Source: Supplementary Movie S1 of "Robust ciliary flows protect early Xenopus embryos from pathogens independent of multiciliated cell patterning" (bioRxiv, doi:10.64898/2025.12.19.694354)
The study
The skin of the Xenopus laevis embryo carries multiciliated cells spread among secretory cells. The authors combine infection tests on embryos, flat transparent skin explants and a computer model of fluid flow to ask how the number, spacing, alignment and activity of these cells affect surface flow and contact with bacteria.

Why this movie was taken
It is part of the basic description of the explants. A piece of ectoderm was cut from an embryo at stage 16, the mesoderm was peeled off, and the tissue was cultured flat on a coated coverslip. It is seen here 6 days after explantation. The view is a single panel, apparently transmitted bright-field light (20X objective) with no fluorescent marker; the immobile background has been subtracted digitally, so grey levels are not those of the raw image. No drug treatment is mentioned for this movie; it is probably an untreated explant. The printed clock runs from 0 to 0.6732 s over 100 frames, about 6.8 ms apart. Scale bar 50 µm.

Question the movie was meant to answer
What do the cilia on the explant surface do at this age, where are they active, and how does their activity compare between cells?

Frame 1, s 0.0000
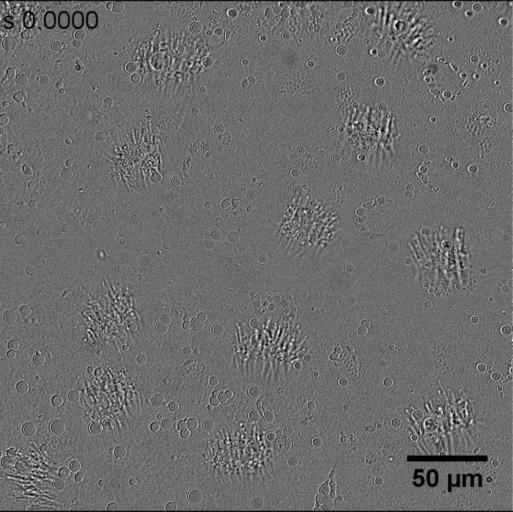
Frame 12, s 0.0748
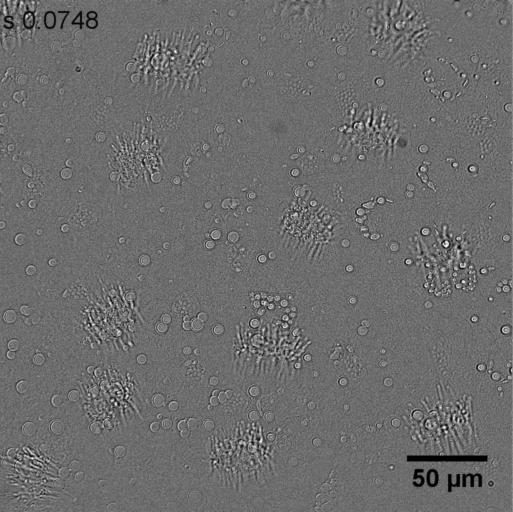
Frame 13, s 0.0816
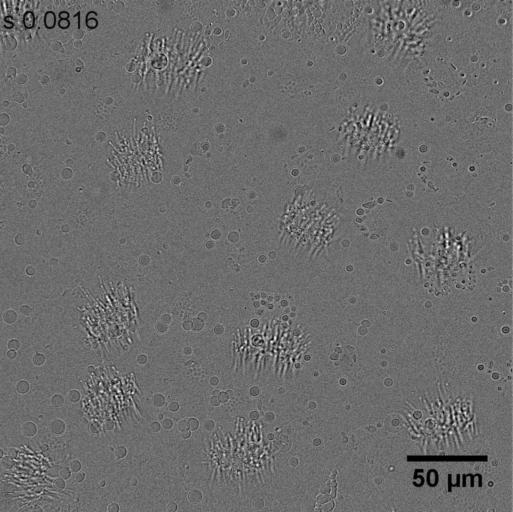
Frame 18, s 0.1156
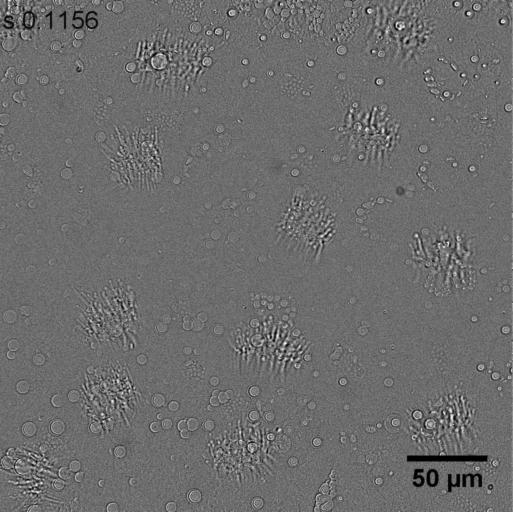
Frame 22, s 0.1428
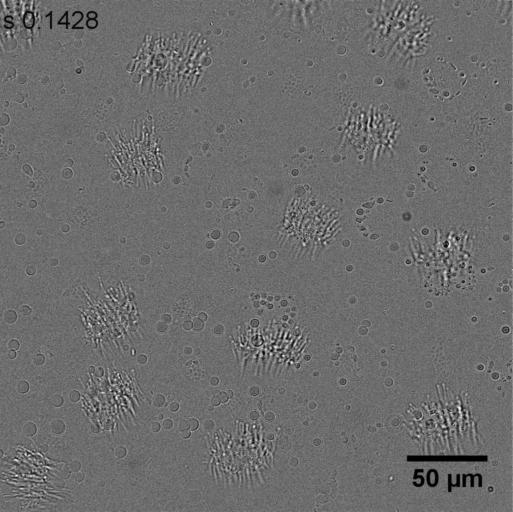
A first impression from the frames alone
One MCC beats at a normal rate but is turned crosswise and pumps crosswise. Most tufts share an axis to within about 25-30°, but this cell's cilia lie about 73° off it throughout while beating at 17.4 Hz, inside the range of its neighbours. The cilia are fairly parallel to each other, so the whole cell is turned rather than disordered. A dark particle crossed the cell along its own axis (about frames 52-62, up to about 1 mm/s). This separates motor activity from tissue-level alignment within one cell. The cause is a guess: a missed planar polarity or flow cue, or a cut edge nearby that is not in view. Counting it simply as an active MCC would hide that it turns the shared flow.

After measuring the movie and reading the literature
One normally beating ciliated cell faces crosswise
In one short movie of frog embryo skin in culture, 1 of 12 measured multiciliated cells beats as fast as the others but points about 73° away from their shared axis; the source paper's own map of beat directions already shows cells turned this much.

Not settled, first: why this cell is turned, whether it stays so, what lies outside the frame, and whether it bends the flow close to it. The only other movie has no cilia.

What is seen is one cell. Of 12 measured tufts in this field, 11 lie within 32° of the mean of the others, and one, at lower left, lies 73° away. Its cilia hold 18° in image coordinates through all 100 frames (sd 3°), and separate cilia can be seen at that angle. It is not weak: 17.5 Hz against 15.4-17.8 Hz, with equal intensity fluctuation. Background flicker is at 32-34 Hz and does not explain the beat. One particle crosses along its lower rim at about 14°, averaging about 0.76 mm/s. That is one event; a search for a second gave none.

Several measurements narrow the claim. The cilia are not uniformly parallel: the tuft fans by 22-24° from top to bottom. The field has a gentle gradient, and a plane through the other cells predicts 61 ± 18° here, so about 30° of the offset may be regional bending; 43° remains, at 2.4 prediction errors, for a cell chosen because it looked odd. The first reader's claim that it turns the shared flow is not supported: flow 52-86 µm from its centre runs at 78-84°, like 83° in the left-middle window, while the window next to the cell gives unstable answers.

The best explanation, an inference, is ordinary spread of planar orientation among active cells. The source paper maps beat directions in a control explant (Fig. 3A). By eye, 3 of 52 arrows lie more than 65° and 9 of 52 more than 50° from their neighbours within 160 µm. Against it, order at short range is usually high (Fig. 3C), so this cell is in the tail; it may be the edge of a bending domain. Fig. 4 shows winding streamlines near the tissue, which makes such domains plausible.

Nearest opened work besides the preprint is PMC7242329: active airway cilia locally beat off the flow direction and may realign. What remains new is small: one turned cell with its frequency measured.

Verdict: a real outlier of a kind that the paper already plots. Tiling the whole explant and staining rootlets would separate a lone misfit from a domain edge.

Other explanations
1. Edge of a bending domain or swirl lying mostly outside the frame (about 45%; a form of the main reading, not exclusive). For: axes drift from 103-118° at upper right to 65-75° at left; drifting particles bend rightward in the lower half; the cell's top is nearest to its neighbours' axis. Against: 43° beyond the fitted plane, 49° in absolute terms from the nearest cell.
2. Cut-edge or fold effect (about 15%). For: explants have folds and ragged borders. Against: none visible here; in Fig. 3A strongly turned cells also occur inside the sheet (by eye). The position of this field in its explant is not given.
3. Missed or incomplete refinement by planar polarity, strain or flow (about 30% as cause). Not testable without basal-body markers or a time course.
4. Imaging artefact or clipping (under 5%). Against: separate cilia are visible at this angle and all 6 of 6 sub-patches lie at 3-34°.
5. Rhythm produced by field vibration (under 5%). The vibration is at 32-34 Hz, about twice the beat, so some contamination of the harmonic is possible.

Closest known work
Nearest: the source preprint (10.64898/2025.12.19.694354), opened: same tissue, per-cell direction map with similar outliers. Left as new: only that one such cell has a measured normal frequency.
PMC7242329 (human airway cultures), passages opened: cilia locally need not beat along the flow; directions can realign by up to 35-40° in 24 h under mucus flow and are stable in regularly washed mature cultures; cites refinement of Xenopus skin explants by external flow. Differs: dense airway epithelium.
PMC7616087 (mosaic ciliated tissues, Xenopus), passages opened: flow fields and point forces per cell; no orientation outlier in those passages.
PMC4741028 (basal bodies in Xenopus), passages opened: rootlets mark cilium orientation; cites Mitchell 2007 and 2009, not opened.
PMC6994656, passages opened: nothing on cilia orientation found; cites Chien 2015 on strain and polarity axis, not opened.
PMC8008965 (mouse trachea, nNOS), abstract only: polarity and frequency studied together.

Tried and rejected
Turning of the shared flow: unstable next to the cell, no turn 52-86 µm away; my earlier 79° came from the farther half, so it does not settle the near flow. A far lower window (x 170-300) likewise locked onto the search limit. Axis from the temporal sd map: low coherence, dominated by granule rings. Automatic particle tracks: some lock onto cilia (about 200 µm/s). A search for a second particle crossing or leaving this tuft gave no coherent path, so the crosswise transport stays at one event. TL and T3 tufts, cut by the frame, were left out. Fig. 3A arrows are by eye, about ±10°.

